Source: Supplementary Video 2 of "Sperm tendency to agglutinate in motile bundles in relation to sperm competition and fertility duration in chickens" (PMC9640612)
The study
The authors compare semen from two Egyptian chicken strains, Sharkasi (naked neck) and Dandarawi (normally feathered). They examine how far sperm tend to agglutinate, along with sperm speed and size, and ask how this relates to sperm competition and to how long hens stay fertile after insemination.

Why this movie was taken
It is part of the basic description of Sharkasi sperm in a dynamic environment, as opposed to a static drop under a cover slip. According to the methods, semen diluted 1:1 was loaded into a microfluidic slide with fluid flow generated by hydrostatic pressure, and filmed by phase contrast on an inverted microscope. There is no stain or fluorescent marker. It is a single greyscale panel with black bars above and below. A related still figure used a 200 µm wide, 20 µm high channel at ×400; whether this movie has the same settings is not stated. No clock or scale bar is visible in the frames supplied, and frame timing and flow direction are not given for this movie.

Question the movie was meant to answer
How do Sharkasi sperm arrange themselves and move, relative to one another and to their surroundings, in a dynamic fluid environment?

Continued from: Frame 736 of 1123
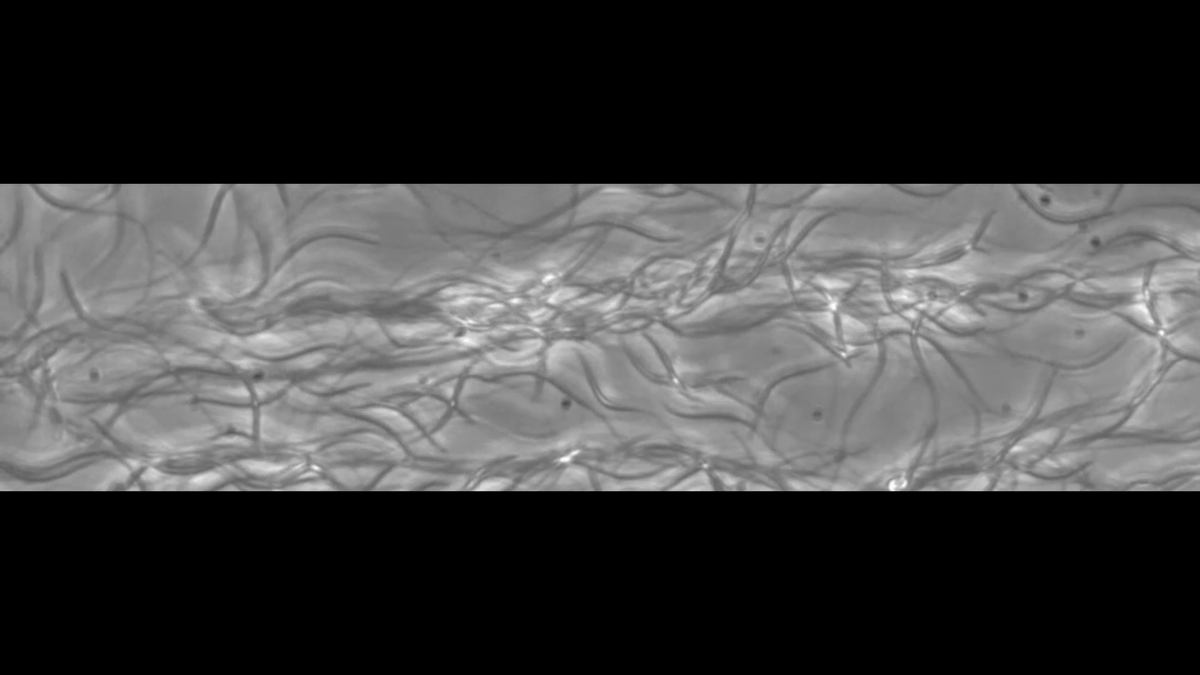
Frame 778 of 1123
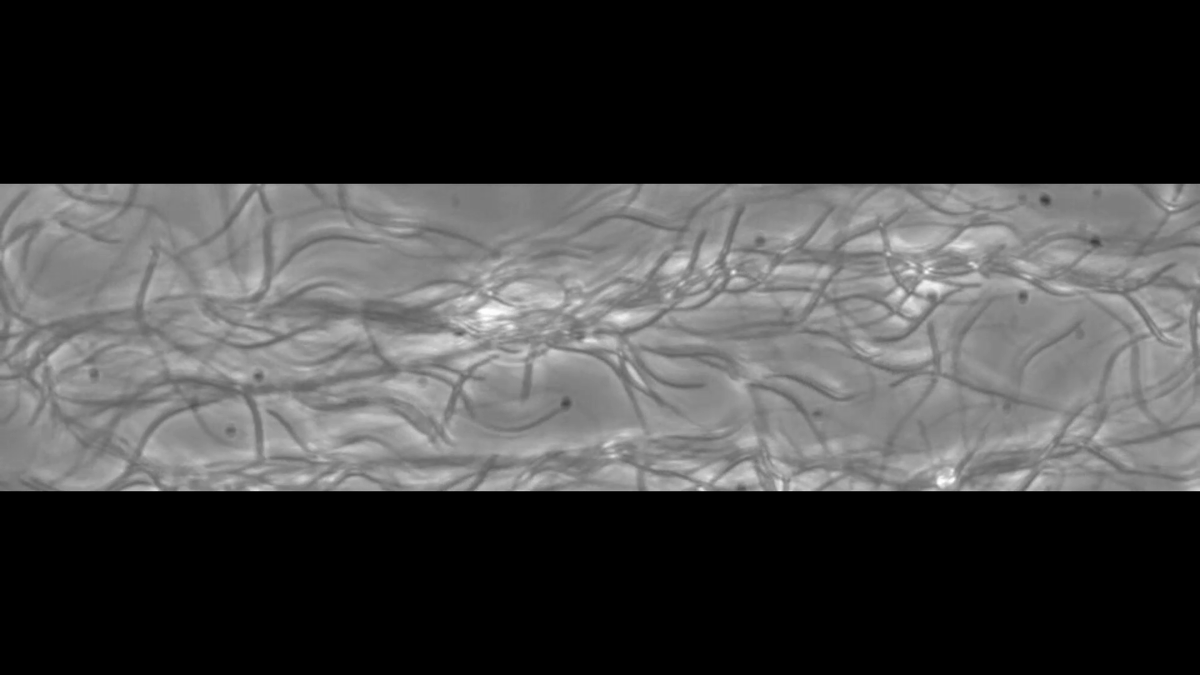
The sperm undo the far-end link while gathering elsewhere, so joining groups proves as reversible as joining cells. The bridge keeps its bright junction through the first part of the interval, then is lost as clear fluid reopens; by the end one cell hangs from the branch close to the lower cells.

In the branch, the lattice first draws into a tight node around a fixed speck, then opens into wide meshes whose crossing points stay close together. Steep cells hanging below it no longer visibly connect from midway on. Above, a side-by-side pair keeps together for most of the interval while its free end swings up and down, as expected of adhered cells that still beat.

Along the lower edge, the second strand now runs the length of the field, compact in parts and braided in others. A bright junction in it and the looped cluster move toward the far end at nearly equal speed, as parts of one travelling strand would, whether it swims, is towed by cells ahead or is carried by flow. The waist's dark band and the cell beside the other speck hold position, probably through local attachment or trapping.

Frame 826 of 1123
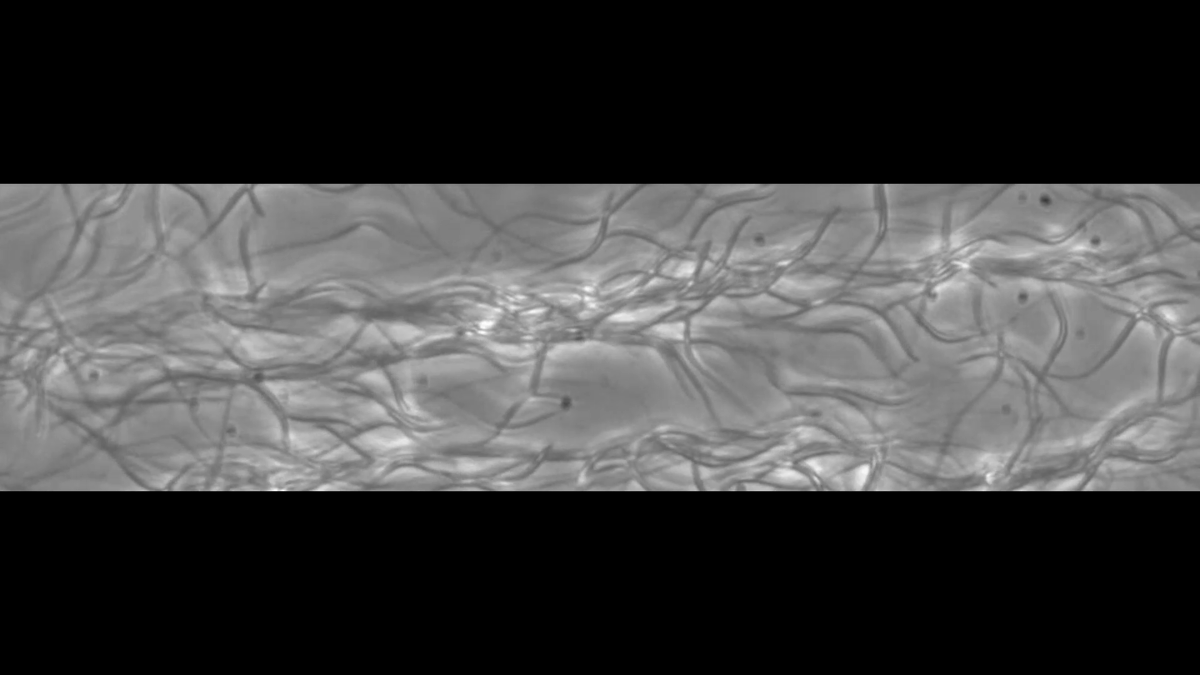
The sperm around the far fixed speck keep a node together while exchanging the cells that make it up. Wide meshes crowd around the speck early, cells loop about it midway, and by the end they form a tight crossing just above it that runs into a compact parallel band. The speck, or material stuck there, may help hold the node, but cells keep arriving and leaving.

Below, steep cells hang from this node early on. Midway, crossing cells make several bright contacts in open fluid, and a small radiating group remains at about that place to the end, so neighbours can gather outside the strands.

Single contacts last longer: a short cell stays at the waist's lower margin, and the cell at the speck nearer the dense end keeps swinging, both consistent with local tethering. The waist's dark band, however, thins late, weakening its reading as a fixed attachment. The looped cluster still moves steadily toward the far end while the strand behind it opens into a braid, so that strand advances even as its cells exchange side contacts; whether it swims or is carried remains open.

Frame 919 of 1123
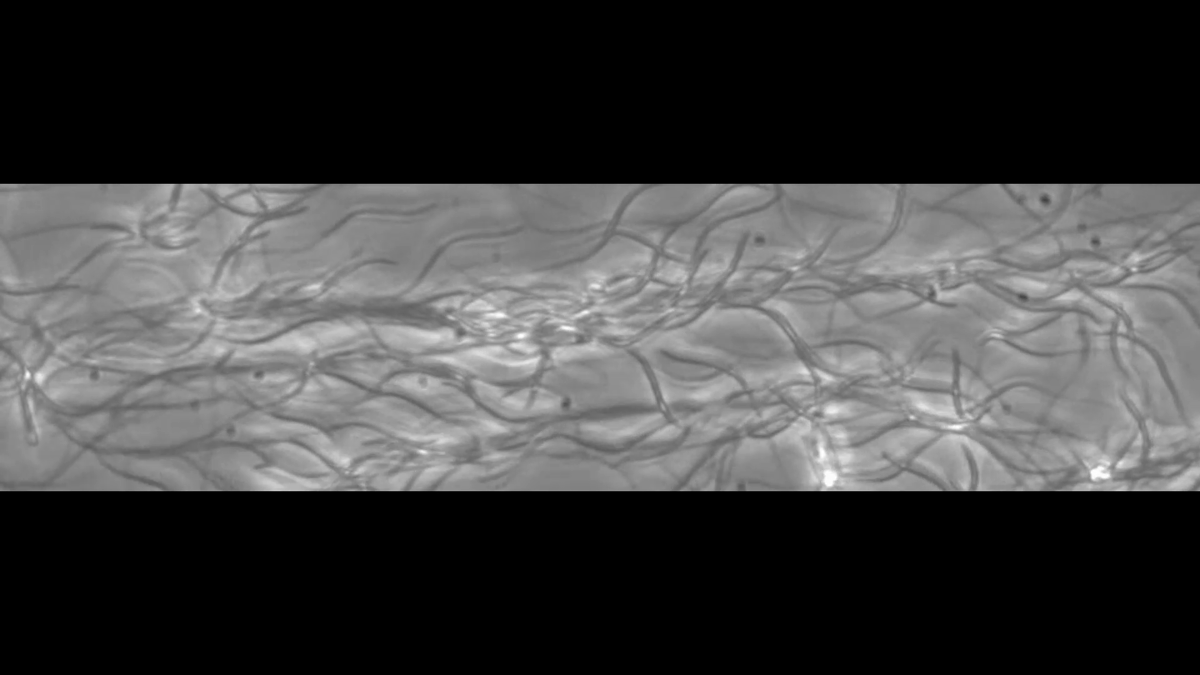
The second strand of sperm swings inward, toward the first, as it advances. Its middle lifts away from the lower edge into an oblique bundle that rises toward the branches, and by the end steep cells from the main strand reach its margin, narrowing the clear fluid between them. Nearer the far end, a few steep cells already run from the branch down to its leading part, having gathered from the radiating group in the open fluid. Weak side adhesion could pull the strands together through such links, although swimming direction or flow may also bring them closer.

The looped cluster moves on toward the far end. In the later views, an elongated bright group and a short steep cell touching the second strand travel the same way, so the strand moves as a unit, with its cells swimming, towing one another or being carried.

The waist's dark band thickens again in nearly the same place, so its earlier thinning was temporary: sperm apparently keep reassembling there. Conversely, the crossing above the far speck loosens after midway, and the cell beside the other speck can no longer be picked out by then. Tethering at specks therefore looks releasable, with local trapping still possible.

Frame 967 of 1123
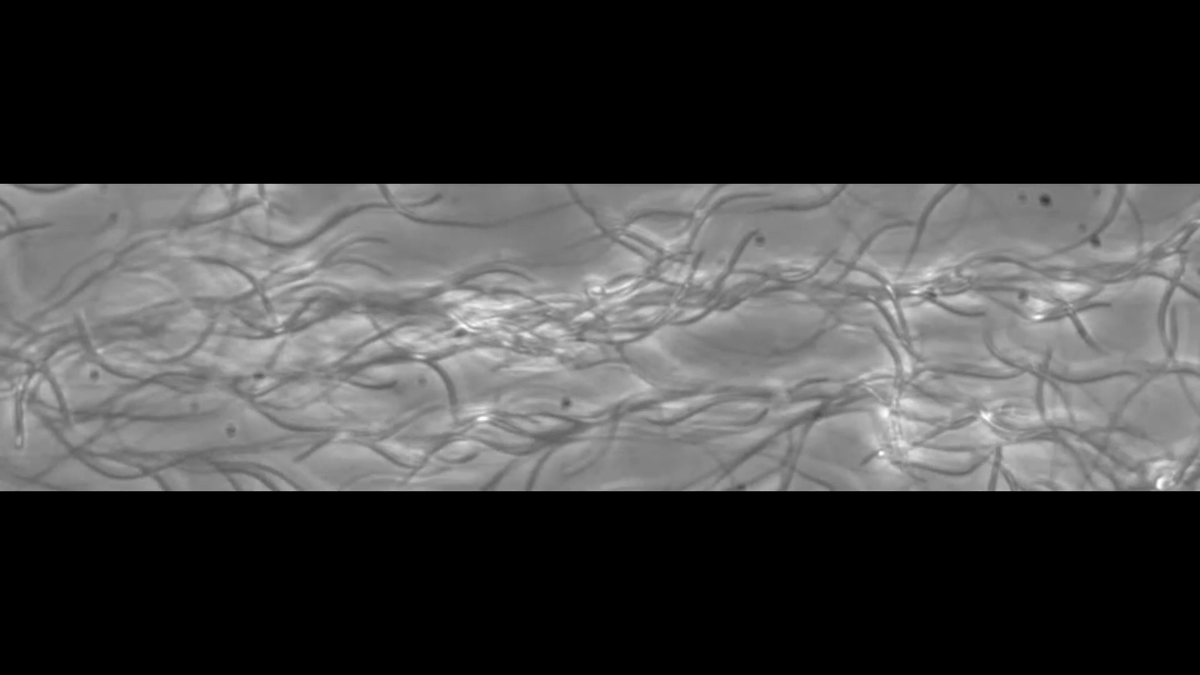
The sperm join the main strand to the second one at a new place while older links shift or open, so the two now behave as a changing network. The steep cells near the far end keep their link to the second strand for about the first half of the interval, moving on toward that end. Behind them, a side-by-side pair descending from the upper branch stays close through most of the interval, shifting the same way and steepening. By the end, these cells and their neighbours form a nearly continuous bridge to the elongated bright group on the second strand. That group and the looped cluster also advance together, so the travelling strand may be drawing the pair along, while side adhesion may keep it together; flow remains possible.

Nearer the waist, steep cells reach the second strand until late, then clear fluid replaces them. The waist's dark band tightens by midway before opening into arched, crossing cells, which again points to repeated assembly there. The second strand keeps its course while its members change, and projecting cells persist on the upper margin. Reversible adhesion fits, although entanglement could also hold the bridge.

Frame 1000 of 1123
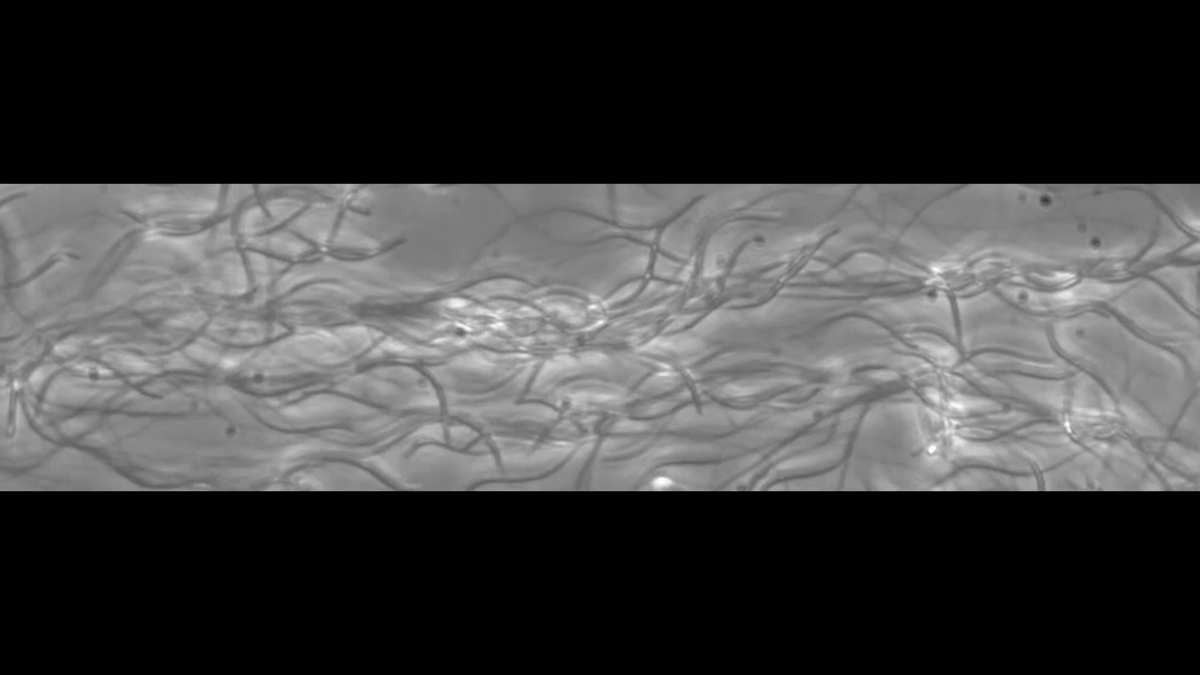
The sperm keep their bridge between the two strands while reshuffling the cells in it, so the link behaves as a shared node. Steep and arched cells from the upper branch converge on one junction, lie side by side as a thick band about two-thirds through, then separate again, yet the junction survives and moves toward the far end. Weak side adhesion that beating can peel apart would do this, though crossing cells could also hold the junction.

The elongated bright group below moves the same way, with only a brief slowing of its bright tip late, while a small looped group ahead of it advances faster. Links to both strands probably restrain the bright group, although this slowing is slight beside its overall advance.

The waist's dark band tightens again by the end, supporting repeated assembly there, and a bright contact on the nearby upper margin hardly moves. Below, the second strand loosens into crossing, steep cells, so cohesion again shifts from place to place.

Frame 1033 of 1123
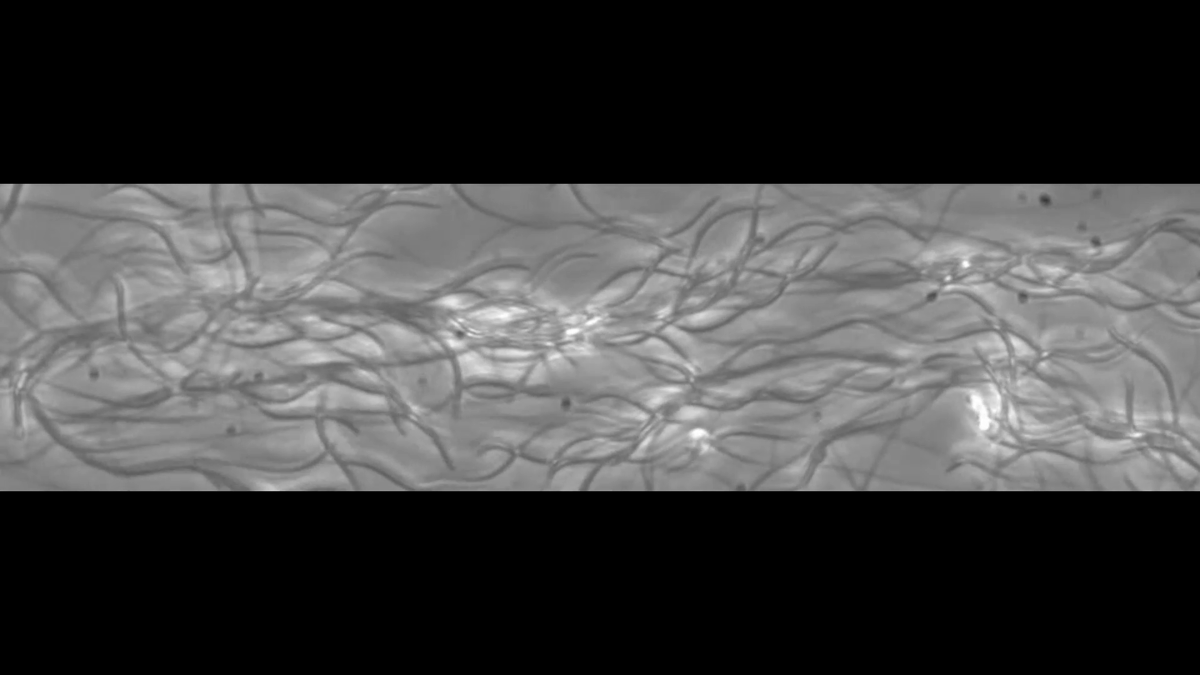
The sperm are pulling their bridge between the strands apart without yet breaking it. Its upper junction moves steadily toward the far end, ahead of the elongated bright group below, which keeps creeping the same way after its brief hesitation. Over the first two-thirds, descending cells lie side by side and converge on this junction. They then cross and fan out, so by the end one curves down toward the bright group while another still reaches the upper junction. The advancing second strand probably draws the node along while beating peels side contacts apart, with other links restraining the bright group.

A second bright cluster, at the lower edge in the early views, moves toward the far end and inward at comparable rates, ending beside radiating cells of the second strand. That sideways approach suggests swimming or pulling by bound neighbours rather than simple carriage along the channel. The waist keeps its place as its cells rearrange. Adhesion and entanglement both remain possible.

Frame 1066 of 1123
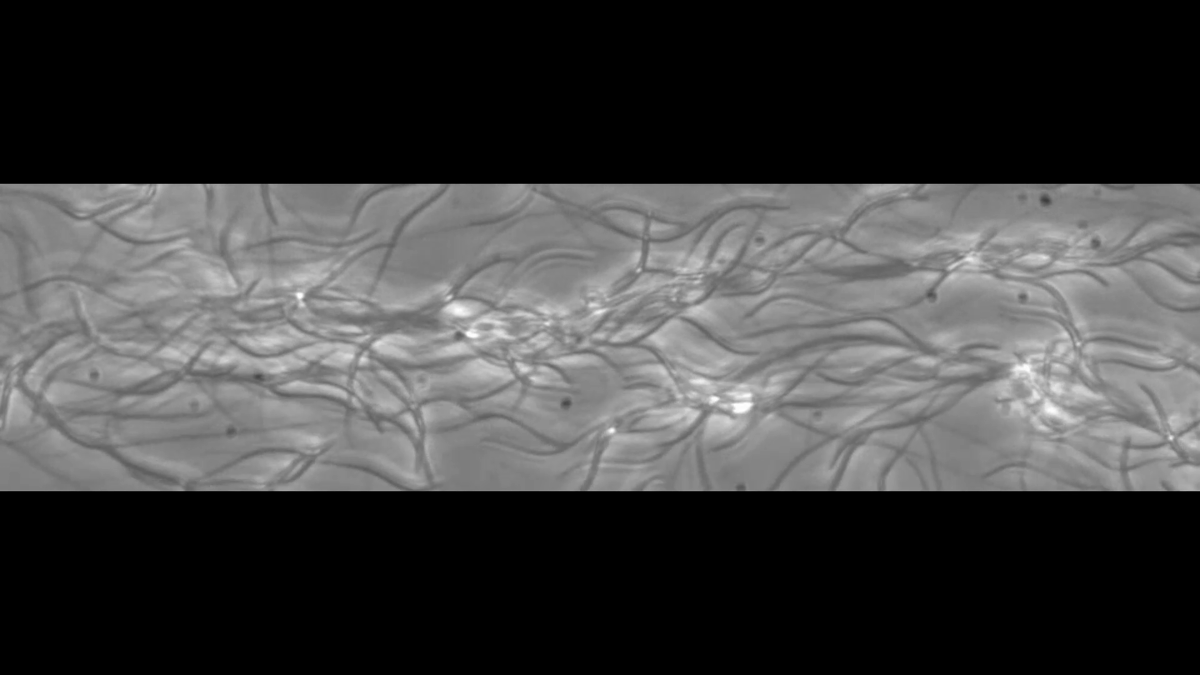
The sperm keep the two strands connected: the fraying I described reverses as cells from the upper branch come back side by side into a thick descending band, cross and separate again, and by the end still run through the junction into the second strand. The junction shifts toward the far end with that strand, consistent with a contact that slides or re-forms along the upper branch.

The second bright cluster moves the same way and inward until it merges with a crossing node of the second strand. Pulling by bound, beating neighbours probably contributes, and side contacts may capture it.

I should correct my view of the elongated bright group as simply sperm: it resolves into a rounded grey body with a bright projection, then a ragged clump ringed by cells. It may be trapped seminal debris, another cell or coiled sperm, although rolling or focus could alter its appearance. Foreign material may therefore help hold this node together, weakening adhesion between sperm as the sole explanation. The waist's dark band thickens and loosens without moving.

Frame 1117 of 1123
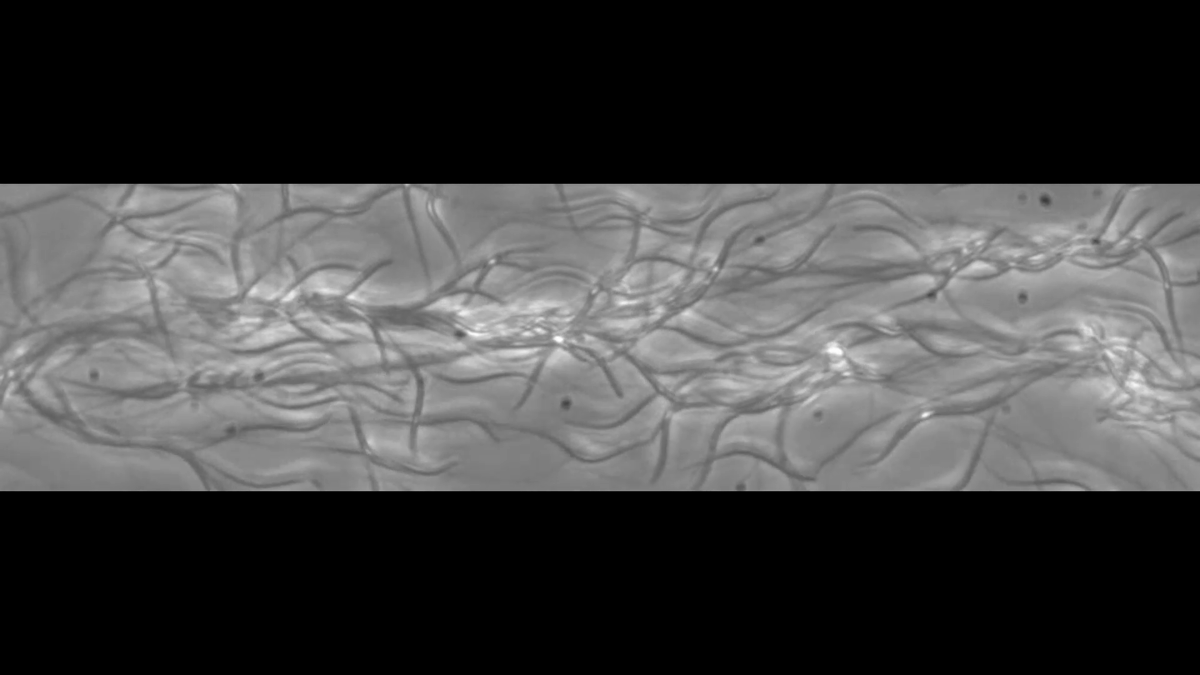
The sperm end the movie still cohesive, as a changing network of bundles in which some nodes hold while others travel. The bridge to the second strand shifts toward the far end and thins. Its thick descending band peels into a side-by-side pair after midway, and by the end only a few steep or arched cells approach the second strand. Beating and flow are probably loosening weak side contacts there.

The ragged clump beside it travels the same way and opens into an oblique lattice of crossing threads, so at least part of it is probably sperm, although seminal debris may remain. The merged bright node also advances steadily and inward, intact. By contrast, the waist's dark band stays in place, as does a bright junction in the upper branch until it opens late.

Overall, these Sharkasi sperm mostly associate side by side, exchanging partners without dispersing. Reversible adhesion fits best, but entanglement, flow and trapping remain unseparated.

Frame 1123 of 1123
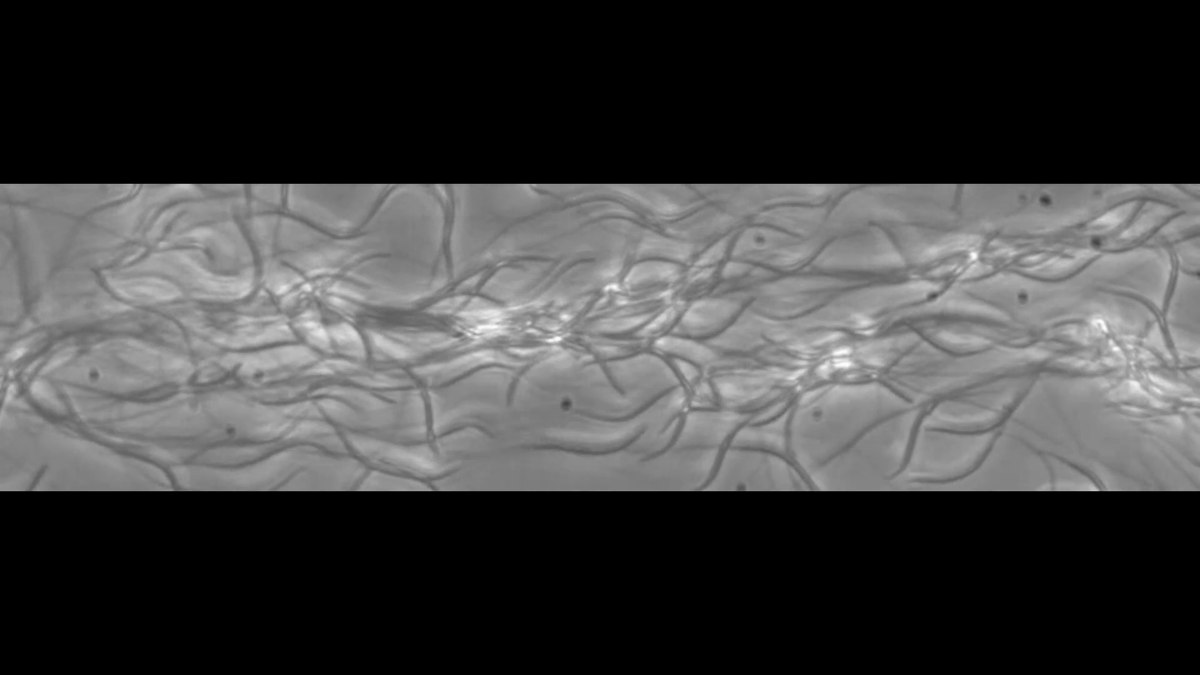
In the last few frames, the sperm keep the thinned bridge to the second strand by swapping one contact for another. A steep cell stays linked to the upper branch while a bend moves down it, as expected of active beating; its lower part swings onto an arched cell leading into the second strand, leaving a Y-shaped contact. Meanwhile, two arched cells side by side there draw together until they look like one. My last note made the bridge sound close to separating; it had not broken. Below, the reverse happens: cells sharing a bright contact bow apart around a lens-shaped gap.

The waist's bright junction does not move, whereas the ragged clump and crossings in the second strand still creep toward the far end. So held and travelling contacts coexist to the end. Forming and peeling side contacts within so few frames favours weak, reversible adhesion, although the Y could be cells crossing at different depths.

